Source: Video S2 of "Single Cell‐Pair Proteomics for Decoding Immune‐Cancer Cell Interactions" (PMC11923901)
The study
The authors build a microfluidic platform that pairs one natural killer (NK) cell with one tumour cell, films the pair in co-culture, then retrieves it for proteomics. The cells are human lines: NK92MI (NK cells) and K562 (chronic myelogenous leukaemia cells).

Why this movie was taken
It is the bulk co-culture, done before the single-pair experiments. Many NK92MI and K562 cells were mixed at a 1:1 number ratio and imaged by fluorescence every 5 min for 8 h. Left: a fixed text legend. Right: the field of cells. Red: NK92MI cells (Calcein Red-Orange, a live-cell dye). Blue (spelled "Blus" on screen): K562 cells (CellTracker Blue). Green: SYTOX Green, a nucleic acid dye used to mark dead cells; the on-screen label says "apoptotic cells". The dyes are those given for the study as a whole. No clock is printed. Scale bar 100 µm.

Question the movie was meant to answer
In a mixed population, do cells die over 8 h, which ones, how many, and when?

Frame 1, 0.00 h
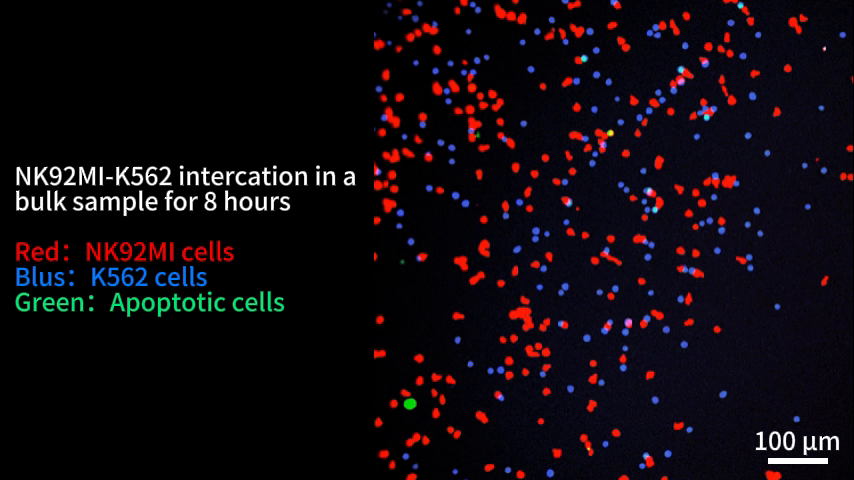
Two human lines share this dish: NK92MI, an NK line that makes its own IL-2, and K562, a leukaemia line known to carry almost no MHC class I and to display ligands for activating NK receptors. In other work, an NK cell that finds such a target forms an immune synapse, moves its lytic granules there and releases perforin and granzymes; death-receptor ligands offer a slower route. SYTOX Green enters only after the plasma membrane fails, so it reports late death of either type, whether apoptotic or lytic, and lags behind the lethal hit. The movie asks which cells reach that point, how many and when.

At the start both populations are largely alive. Most NK92MI cells retain calcein, which requires active esterases and an intact membrane, and most K562 cells exclude SYTOX. The K562 cells are round and mostly single, while many NK92MI cells sit in clumps, as this line tends to grow, and a few are elongated. Some NK cells already touch K562 cells, but contact alone does not show a synapse. A few SYTOX-positive objects, several overlapping K562 label and one overlapping calcein, set the baseline; they probably include cells damaged during handling, though very early killing cannot be excluded.

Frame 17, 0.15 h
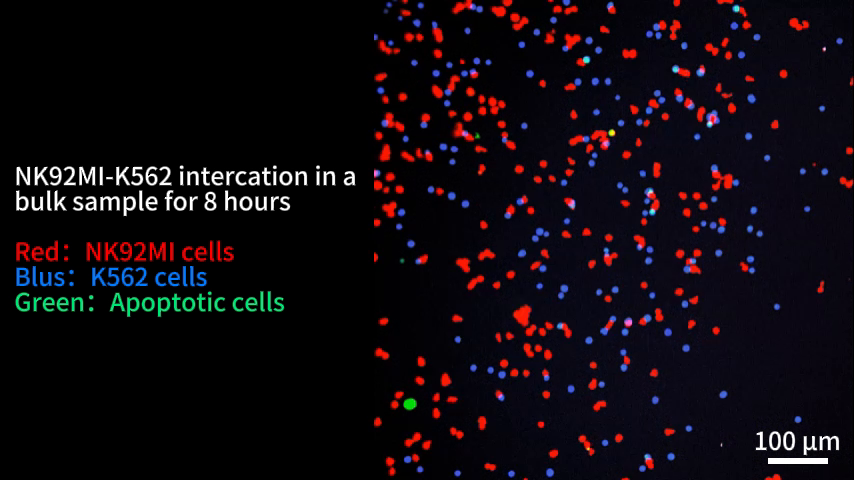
NK92MI cells are searching the dish by crawling, and killing has not yet registered. Over these few minutes they shift position, change outline and rearrange within their clumps, while K562 cells stay round and mostly move little, as expected for a non-adherent line that is probably being drifted or nudged. This difference means that NK motility makes most of the new contacts.

One elongated NK cell near the centre, already touching a K562 cell at one end, shortens and gathers its body against it. That would fit a migrating cell stopping and rounding onto a target as actin is reorganised at an early synapse, but with no granule or actin marker, this is a guess.

The SYTOX-positive set is essentially the one present at the start, and I see no clear new entry. Any hit delivered now could still be silent, because membrane failure comes later. NK cells also remain beside some already SYTOX-positive K562 cells, so touching a dead cell does not identify its killer.

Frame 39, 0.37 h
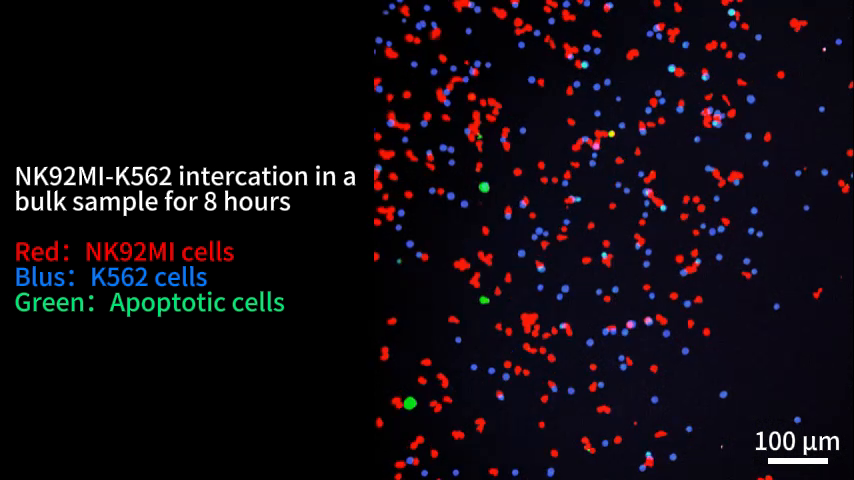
The first sign consistent with killing may have appeared, but most K562 cells still exclude SYTOX. Near the centre, a K562 cell pressed against an NK92MI cell is distinctly SYTOX-positive from about 0.30 h. Perforin-mediated damage could act this fast, since other work shows hits within minutes of synapse formation. However, the signals of the two cells overlapped earlier, so the NK cell may simply have moved off an already dead K562 cell.

The two brightest new SYTOX-positive objects, left of centre, are probably not deaths in place. Each enters as a faint, broad disc where no cell was in focus, then sharpens into a compact body by the next frame, as expected for an already dead cell sinking into the focal plane. Counting them as fresh kills would overstate killing.

NK92MI cells keep crawling and regrouping, drawing into a tighter chain at upper left, which may concentrate killers in some places and leave many K562 cells untouched.

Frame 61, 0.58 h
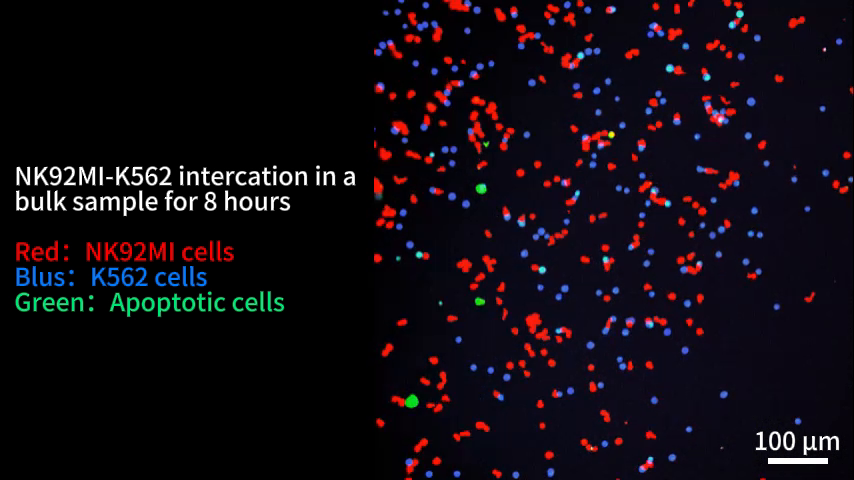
K562 cells are now dying in contact with NK92MI cells, and SYTOX-positive K562 cells roughly double in this interval, from about 10 to 20. The clearest case is at upper right: an NK cell beside an already SYTOX-positive K562 cell reaches an intact neighbour by about 0.41 h, and that neighbour takes up SYTOX by 0.58 h. One NK cell may have served two targets in turn, though who killed the first is unknown.

At far left, a K562 cell paired with one NK cell excludes SYTOX until 0.44 h, takes it up at about 0.47 h and is bright by 0.51 h. A second, left of centre and touched by an NK cell, brightens at about 0.41 h, and a third, at upper left, from about 0.44 h, though its contact is less clear.

Membrane failure about ten minutes after a visible first contact fits perforin and granzyme delivery better than slower death-receptor signalling; spontaneous death remains possible. Most K562 cells remain SYTOX-negative, including many touching NK cells.

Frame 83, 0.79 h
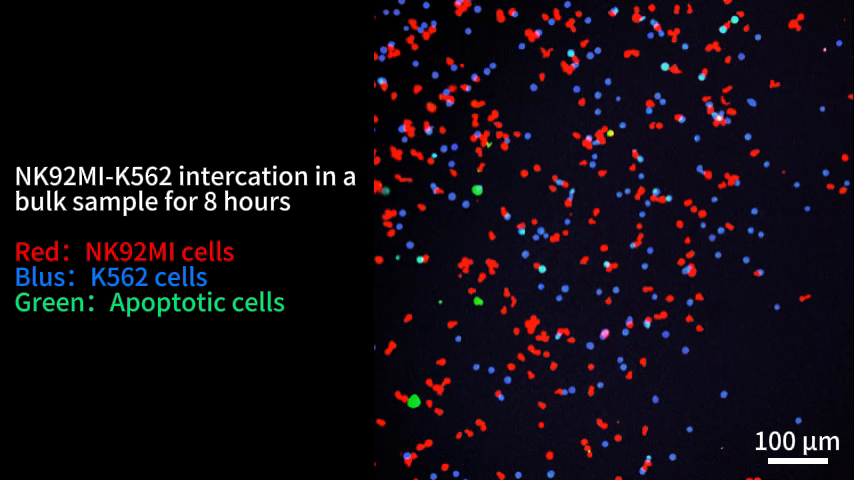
Killing keeps spreading, with K562 cells crossing into membrane failure one at a time at separate contacts. Near the upper-left edge, a K562 cell touching NK92MI cells excludes SYTOX through about 0.69 h and takes it up from about 0.73 h. Another, right of centre beside an NK cell, becomes SYTOX-positive at about the same time. Such scattered deaths fit local delivery at individual contacts better than a shared soluble toxin, though spontaneous death is not excluded.

The NK cell of the far-left pair still touches its K562 target about 0.3 h after SYTOX entry. In other work, NK92-MI cells often stay on targets for more than an hour, while primary NK cells usually leave within ten minutes (PMC5216932), so slow release may be a trait of this line. It would limit serial killing, though simple adhesion could also hold the pair.

NK cells also gather around a K562 cell near the upper centre, where overlapping signals hide its state. Most K562 cells still exclude SYTOX, and NK cells broadly retain calcein. The dim SYTOX object at the left edge sharpens and blurs again, so it is probably a dead cell shifting in focus.

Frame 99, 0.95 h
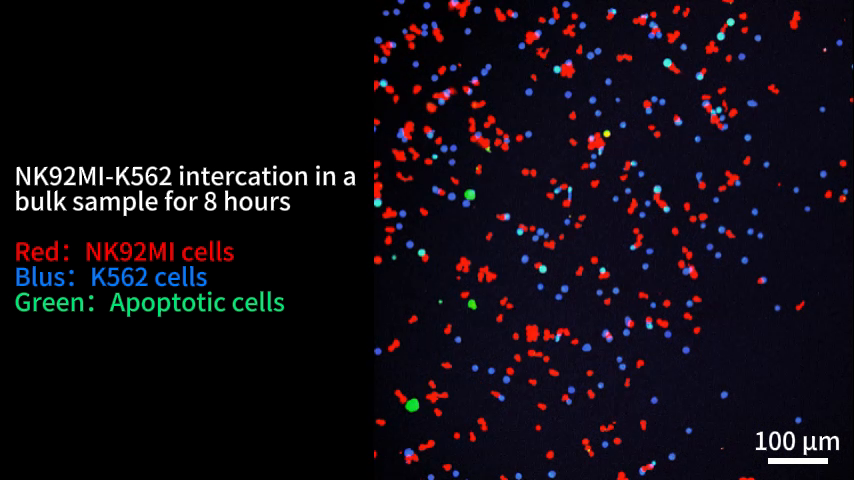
K562 cells keep losing membrane integrity singly, always where NK92MI cells hold them; SYTOX-positive K562 cells now number about 27. At the lower edge of the upper-central NK clump, a stretched SYTOX-positive K562 cell shows at about 0.92 h. It probably took a lethal hit inside the clump, where NK cells pull on it as they move, but it may have been dead already and only now be exposed.

Slightly below, NK cells bridge K562 cells in a chain. The narrow, stretched K562 cell there carried SYTOX at one end before this interval, so it is an older death. The rounder K562 cell next to it, touched by NK cells, takes SYTOX up more clearly by about 0.95 h and looks like the newer one.

The upper-central NK cells draw into a compact rosette as the dead K562 cell shifts around its rim. This suggests crowding onto one dead target, though NK92MI cells also aggregate with each other, as the lower clump tightening without an obvious central target shows.

The dim SYTOX object at the left edge resolves into a K562 cell by 0.84 h, supporting the focus explanation. Most K562 cells still exclude SYTOX.

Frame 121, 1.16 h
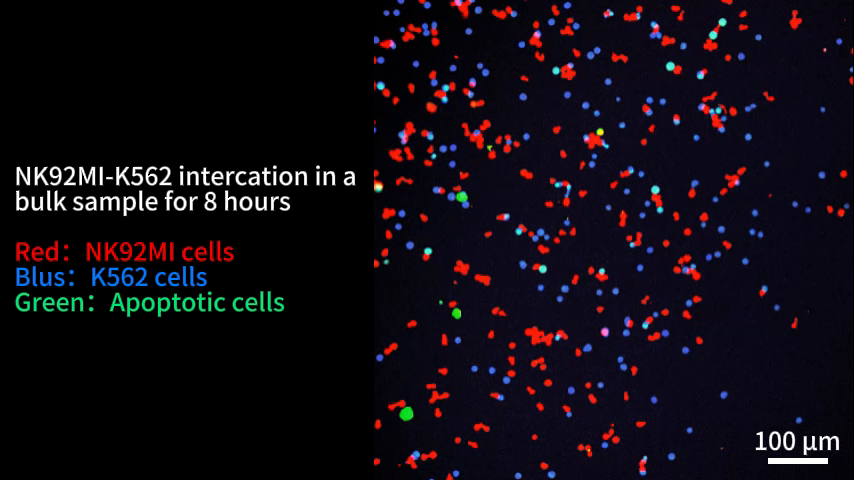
NK92MI cells have now brought about 31 K562 cells to membrane failure, three times the number at 0.37 h, and many stay on or draw over their targets. In the upper-left NK cluster, two K562 cells held by the same group turn clearly SYTOX-positive between about 0.95 and 1.1 h, so one cluster can lose several targets close together, although shifting NK cells could have uncovered an older death.

Below the centre, an NK cell and a K562 cell that lay side by side come to overlap almost completely from about 1.06 h, without visible SYTOX entry. The NK cell has probably climbed onto a still-intact target; internalisation is possible, but a flat projection cannot show it.

At the far-left edge, calcein and SYTOX overlap from about 1.12 h, which could be an NK cell covering its dead partner or an NK cell losing its own membrane integrity. The stretched SYTOX-positive remnant swings around the central rosette, so moving NK cells still drag dead material. Most K562 cells remain SYTOX-negative.

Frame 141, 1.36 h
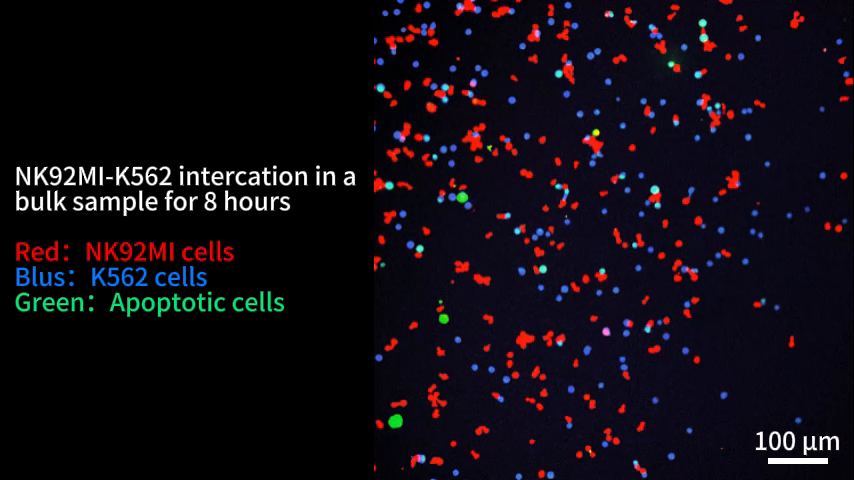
NK92MI cells keep crawling and holding contacts, but new K562 membrane failures remain few. The main change is in a K562 cell near the upper right that was already SYTOX-positive: between 1.33 and 1.36 h its rounded body gives way to a small bright remnant with a diffuse SYTOX haze around it, next to an NK cell. The corpse has probably ruptured and spilled nucleic acid, a step beyond membrane permeability, although an out-of-focus dead cell passing over could look similar.

At the far-left edge, the overlapping calcein and SYTOX signals separate into a SYTOX-positive K562 cell and a calcein-bright NK cell beside it. This favours an NK cell covering its dead target over the NK cell itself dying.

The NK–K562 overlap below the centre persists without clear SYTOX entry, so close coverage for about 0.3 h has not visibly breached either membrane. The central rosette reshapes against intact K562 cells while its dead remnant disappears from view, perhaps hidden or detached.

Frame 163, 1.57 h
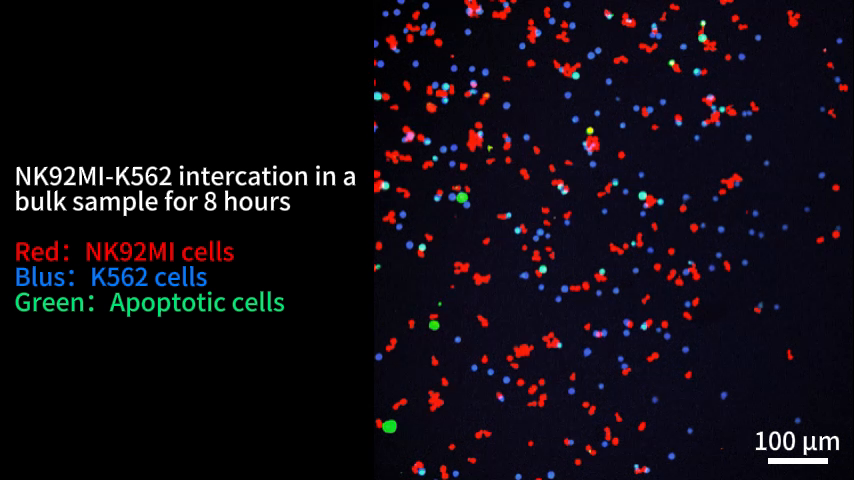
Dead K562 cells are now breaking up, while fresh killing stays slow: I see no K562 cell that clearly becomes SYTOX-positive in this interval. The haze around the upper-right remnant clears by about 1.42 h. A neighbouring SYTOX-positive K562 cell then repeats the sequence, with a brief haze at 1.50 h and a small remnant afterward. The repeat supports rupture and dispersal of nucleic acid over a passing out-of-focus cell. These are late stages of existing deaths, not new kills.

Below the centre, the overlapping NK and K562 signals begin to separate from about 1.46 h, and both cells still exclude SYTOX. The NK cell therefore probably lay over its target, which makes internalisation less likely; even prolonged contact need not kill visibly.

NK92MI cells in the central rosette draw over adjoining K562 cells, whose SYTOX status stays unchanged. Right of centre, NK cells gather between dead K562 cells and probably push one aside, so corpses continue to occupy NK cells.

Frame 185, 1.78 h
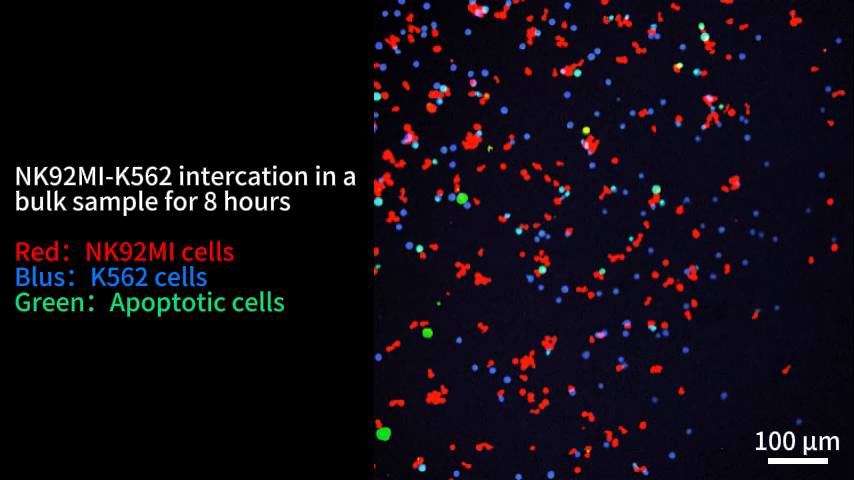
NK92MI cells spend much of this interval on K562 cells that are already dead, and new killing is sparse. Left of centre, NK cells gather more tightly against one SYTOX-positive K562 cell. At the smaller of the two lower NK clumps, another is carried from the side to the underside as its NK neighbours rearrange, and right of centre NK cells probably push or drag a corpse about 20 µm. Continued adhesion or activating ligands on dead cells could hold the NK cells there, delaying their search for live targets.

The clearest new death is near the upper-left edge of the field. A K562 cell drawn against an NK cluster lost its round outline while still SYTOX-negative, and takes up SYTOX from about 1.6 h, bright by 1.69 h, which fits a hit delivered in that contact. Just below centre, the SYTOX-positive K562 cell touching NK cells is an older death uncovered again.

The two large SYTOX-only bodies toward the lower left drift together while nearby cells do not, which suggests loosely settled dead material moved by fluid. Most K562 cells still exclude SYTOX.

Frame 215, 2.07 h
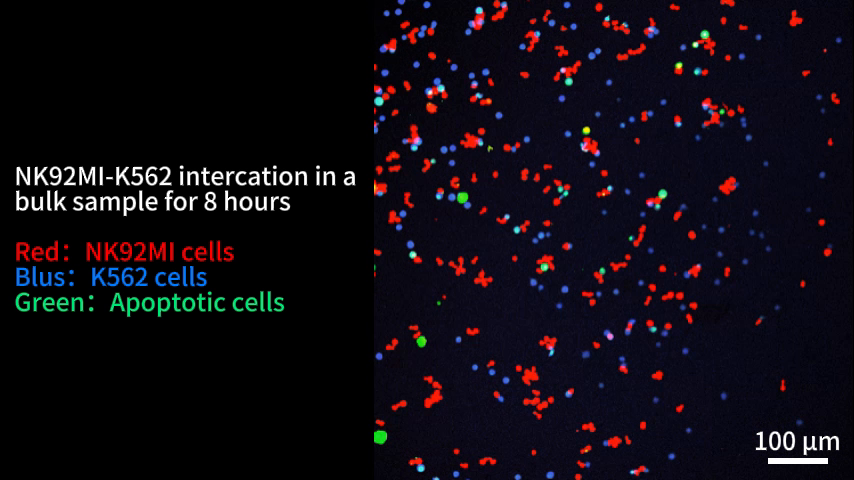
NK92MI cells keep holding dying K562 cells, but I see no K562 cell clearly cross into membrane failure in this interval. Just right of centre, a K562 cell beside an NK cell carries SYTOX in only part of its body throughout while the rest keeps CellTracker. SYTOX probably marks its off-centre nucleus behind a leaky membrane, and the signal looks stronger or weaker as the cell turns. A membrane can therefore be permeable for a long time before the cell falls apart. A small calcein–SYTOX overlap on the NK side by 2.02–2.07 h could be target debris lying on that NK cell or damage to the NK cell itself.

K562 cells look dimmer across the field, live and dead alike, so the SYTOX-dominated look of the corpse held left of centre is probably optical and not dye leaking from it.

At the far-left edge, the NK neighbour overlaps its corpse again at 1.88 h, then the corpse disappears by 2.07 h, perhaps covered or pushed out of view. Below and right of centre, an NK cell and a K562 cell merge into one compact, SYTOX-negative overlap, again showing that close coverage need not mean visible death.

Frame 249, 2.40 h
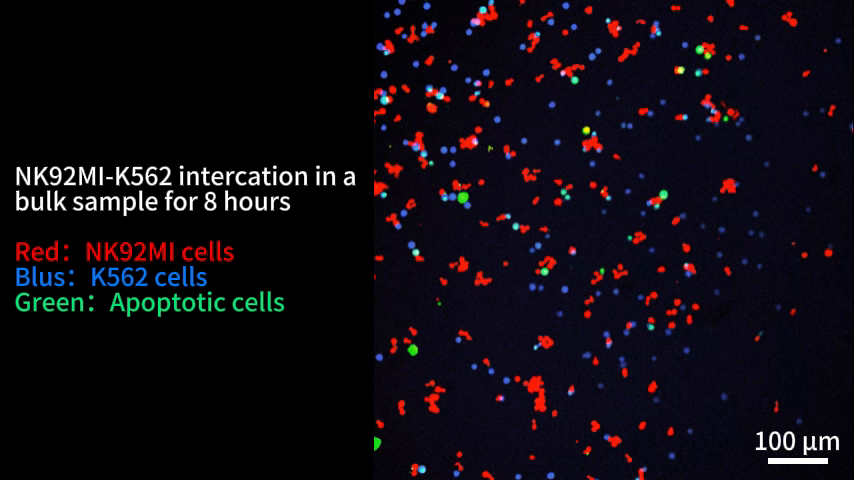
NK92MI cells repeatedly mount and leave K562 cells without visibly killing them, and I see no clear new K562 membrane failure in this interval. The compact overlap below and right of centre opens by 2.13 h into an NK cell and a K562 cell, both still SYTOX-negative. Another pair, nearer the centre, overlaps fully at about 2.24 h and is side by side again by 2.30 h. Such brief coverage suggests crawling over the target, perhaps without sustained synapse signalling, though sublethal or delayed damage would be invisible here.

At the smaller lower NK clump, the dead K562 cell stretches to about 2.34 h, then shows as a small piece at the clump's edge by 2.40 h. The NK cells probably still pull on it through adhesion.

The far-left corpse reappears from 2.13 h, so it had been hidden or out of view, not destroyed. The NK cell beside the partly SYTOX-positive K562 cell right of centre keeps its calcein, favouring overlap or attached debris over NK death.

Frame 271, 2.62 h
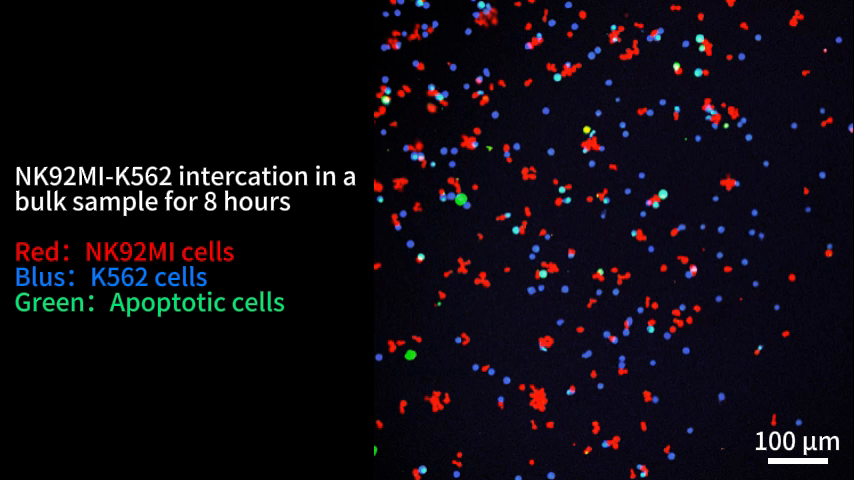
NK92MI cells keep regrouping and covering corpses, but I see no K562 cell that clearly crosses into membrane failure. K562 cells at the lower right look far brighter from 2.44 h, all in one step, so this is a focus or exposure change and not recruitment of new cells; dead K562 cells regain CellTracker with the live ones.

On the left, an NK cell emerges beneath a SYTOX-positive K562 cell by 2.51 h and overlaps it again by 2.62 h. Near the centre, calcein and SYTOX overlap from about 2.51 h on a K562 cell that has been SYTOX-positive since early in the movie, so an NK cell is covering an old corpse. Holding the same corpse for about two hours ties up an NK cell that could be searching.

The large lower NK clump rounds up without a visible target, suggesting NK–NK adhesion that also keeps some killers from searching.

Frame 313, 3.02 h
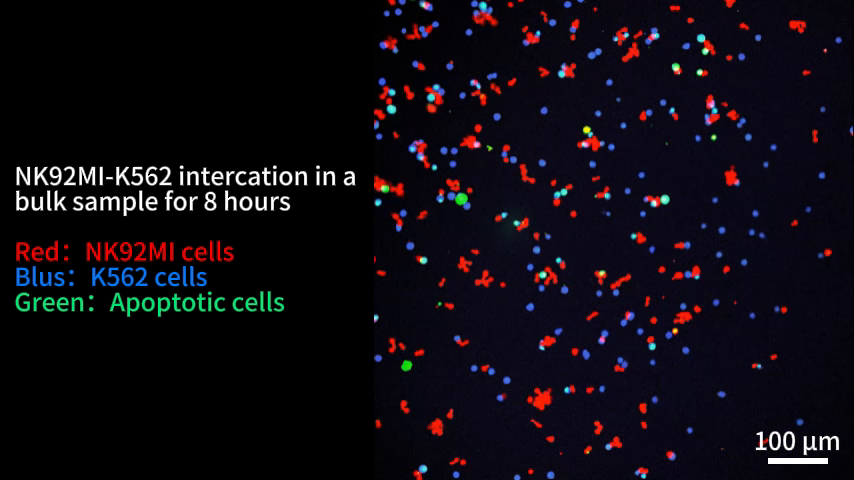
K562 corpses are bursting against NK92MI cells, once at upper right at about 2.8 h and again left of centre at 3.02 h. Each SYTOX-positive K562 cell keeps a full round body beside an NK cell, then within one or two images sheds a faint SYTOX haze and becomes a smaller, brighter remnant. Secondary lysis would release nucleic acid this way. NK traction might have helped, but the earlier ruptures suggest that fragile corpses can fail after death has already registered.

The NK population is probably also losing a cell. Right of centre, a small NK cell that carries calcein and excludes SYTOX at 2.62 h takes up SYTOX by 2.75 h and keeps both dyes to 3.02 h. Damage from neighbouring NK cells or from its own degranulation is possible, as is spontaneous death; the retained calcein means its membrane leaks only slowly.

At the far-left edge, NK cells uncover the old corpse again. I see no unambiguous new K562 membrane failure; most K562 cells remain SYTOX-negative.

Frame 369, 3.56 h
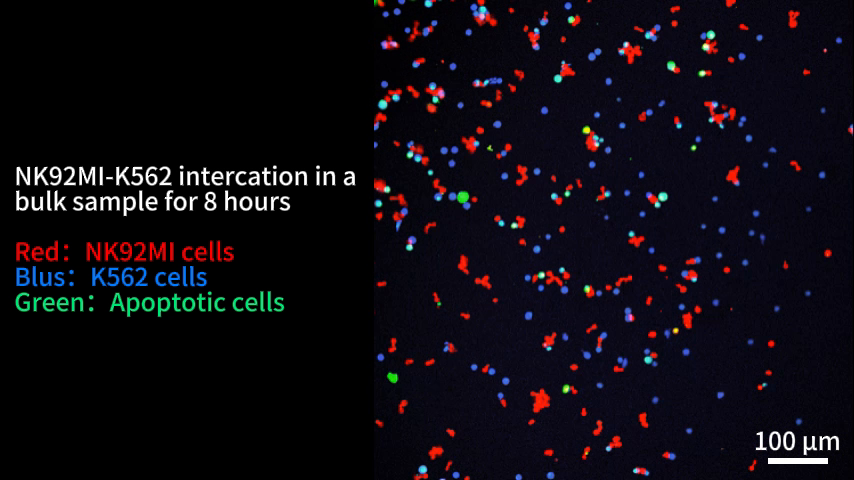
K562 cells rupture abruptly against NK92MI cells, in at least four places between about 3.16 and 3.31 h: beside the large lower NK clump, in the upper-left NK cluster, at the left, and near the top. Each sheds a brief SYTOX haze and leaves a compact, brighter remnant. Near the top, the K562 cell still excluded SYTOX one image before the haze, so it went from intact to lysed within minutes while touching an NK cell, as heavy perforin damage could do. The others already carried SYTOX, so for them lysis is a late step.

The ruptured cell beside the lower clump loses CellTracker as its neighbours keep theirs, so its soluble contents have leaked, and its SYTOX-positive remnant swells from about 11 to 15 µm by 3.56 h, probably as chromatin spreads.

On the left, an NK cell beside a dead K562 cell comes to overlap an intact neighbour by 3.56 h, so holding a corpse need not end its search. Farther down, a round K562 cell turns irregular with small SYTOX-negative pieces, as in apoptotic blebbing or NK traction. Right of centre, the cell with both calcein and SYTOX now stands clear of other NK cells, which favours a dying NK cell.

